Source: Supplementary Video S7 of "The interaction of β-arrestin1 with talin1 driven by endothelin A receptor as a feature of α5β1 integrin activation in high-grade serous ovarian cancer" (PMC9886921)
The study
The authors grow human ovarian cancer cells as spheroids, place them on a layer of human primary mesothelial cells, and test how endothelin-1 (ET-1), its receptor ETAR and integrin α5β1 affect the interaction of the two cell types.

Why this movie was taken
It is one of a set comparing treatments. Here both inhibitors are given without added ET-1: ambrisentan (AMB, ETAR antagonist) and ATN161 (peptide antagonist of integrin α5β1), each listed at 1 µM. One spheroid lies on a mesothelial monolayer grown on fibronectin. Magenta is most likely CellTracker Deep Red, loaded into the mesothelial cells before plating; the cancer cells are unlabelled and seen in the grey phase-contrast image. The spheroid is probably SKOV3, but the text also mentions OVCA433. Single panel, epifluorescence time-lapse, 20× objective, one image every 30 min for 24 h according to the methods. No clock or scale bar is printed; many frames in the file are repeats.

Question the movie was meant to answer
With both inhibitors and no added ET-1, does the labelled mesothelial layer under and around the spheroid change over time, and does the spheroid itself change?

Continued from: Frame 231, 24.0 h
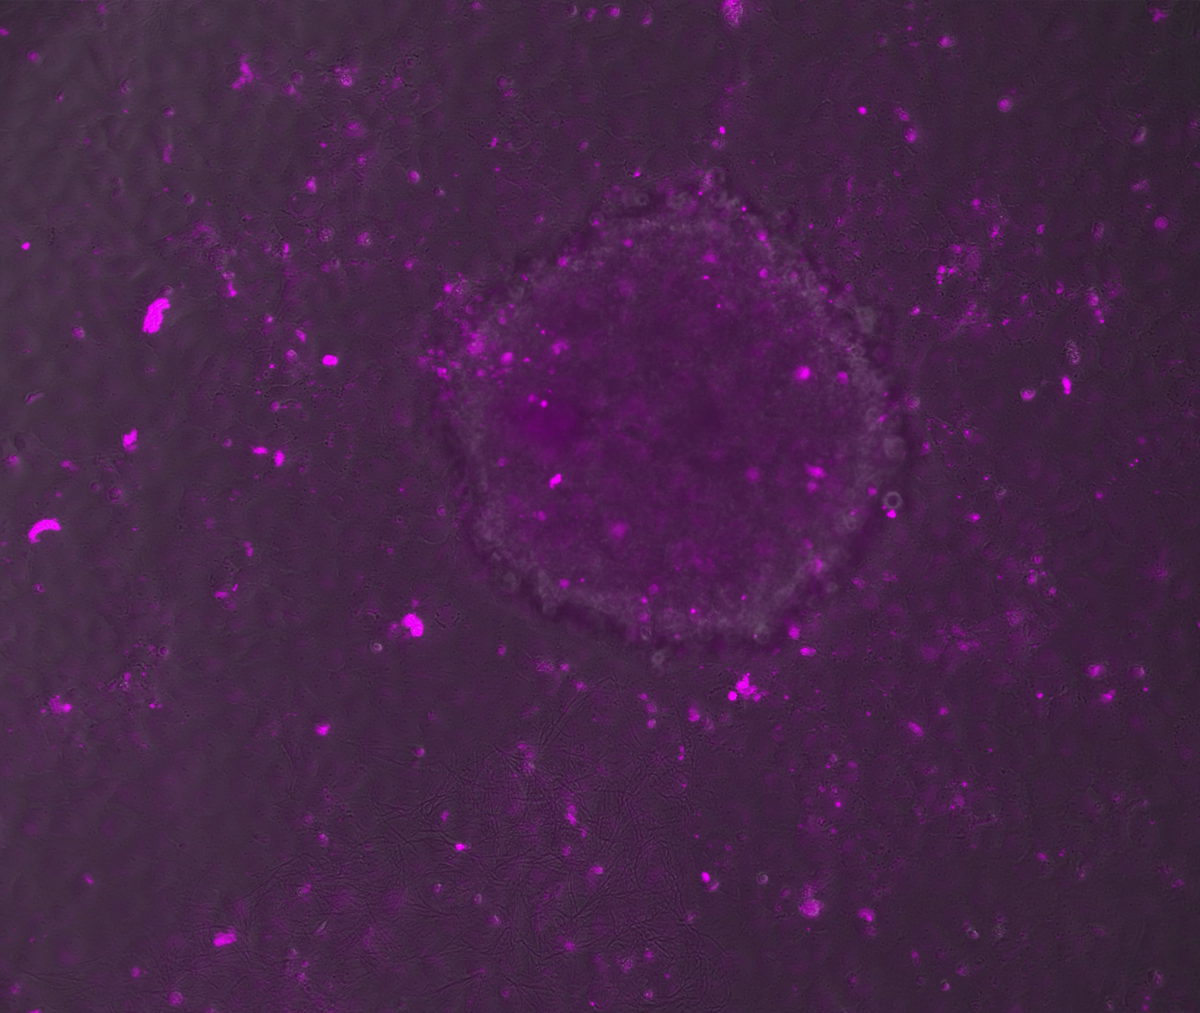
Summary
The tumour spheroid tests whether cancer cells can attach to mesothelium, pry it from its fibronectin matrix and spread into the gap. Ambrisentan blocks ETAR and ATN161 targets integrin α5β1, and no ET-1 is added. At 0 h the spheroid is compact and smooth-rimmed, on a continuous dyed layer. Through 24 h it stays a cohesive aggregate, with no tumour cells spreading onto the mesothelium. Instead it compacts, its outlined area falling by roughly a tenth by 12 to 13 h, while its rim roughens as rounded cells loosen, along the upper rim from about 6 to 10 h. After about 16 h the whole ball also shifts slightly. Labelled mesothelial cells or debris collect on it.

The surrounding sheet stays confluent, with flat cells up to the border at 24 h. Single cells within or on it change: several become knobbly or blebbing and then spherical in place, the clearest at 7.3 to 7.8 h, while granular patches lengthen and retract as weakly spread live cells might. The diffuse dye loses about a third of its signal, most of it in the first 6 to 7 h, without a clearance front.

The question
Both change, but I see no invasion or clearance. The spheroid compacts and its rim roughens without forming a spread skirt (0, 13 and 24 h). Around it the dye dims and becomes more granular, with no hole expanding from the border. The spheroid's lower and adjoining flanks withdraw, and flat, dyed cells cover the uncovered ground, so the mesothelium there was not cleared; the part still covered is blurred. The result fits dual blockade but does not show it. In the companion movies the untreated spheroid also compacts without invading and its dye also fades, whereas the ET-1 spheroid sends a skirt of cells onto the sheet. Low baseline invasion without added ET-1 therefore explains this movie as well as inhibition does. With ET-1 plus both inhibitors, the spheroid already has thin extensions at the start and forms no comparable broad skirt; one spheroid per condition is still weak evidence.

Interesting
1. The spheroid's lower margin retreats by more than a tenth of its diameter from a labelled clump that began at its edge. Until about 16 h a dark mass inside barely moves, so this is mostly compaction; later the texture inside moves too, so the ball probably slides or rolls. I am sure of the retreat and fairly sure of this order. Weak anchorage is a guess; measuring volume in 3D and spheroid displacement with and without ATN161 or a myosin inhibitor would test both.

2. The dye outside falls by about a third, while signal within the spheroid outline falls by about a fifth. Bleaching or dye loss probably explains much of it, since the untreated movie dims by about a quarter in both places. Uptake by tumour cells is a guess. Confocal sections, a dyed monolayer alone and a genetically encoded mesothelial label would separate these.

3. Rounded tumour cells stand out at the rim without spreading, from about 6 to 10 h and still at 24 h. They could be loosening before shedding, or dying. I am fairly sure they are rounded, unsure of their fate. E-cadherin imaging, a caspase reporter and replating shed cells would distinguish these.

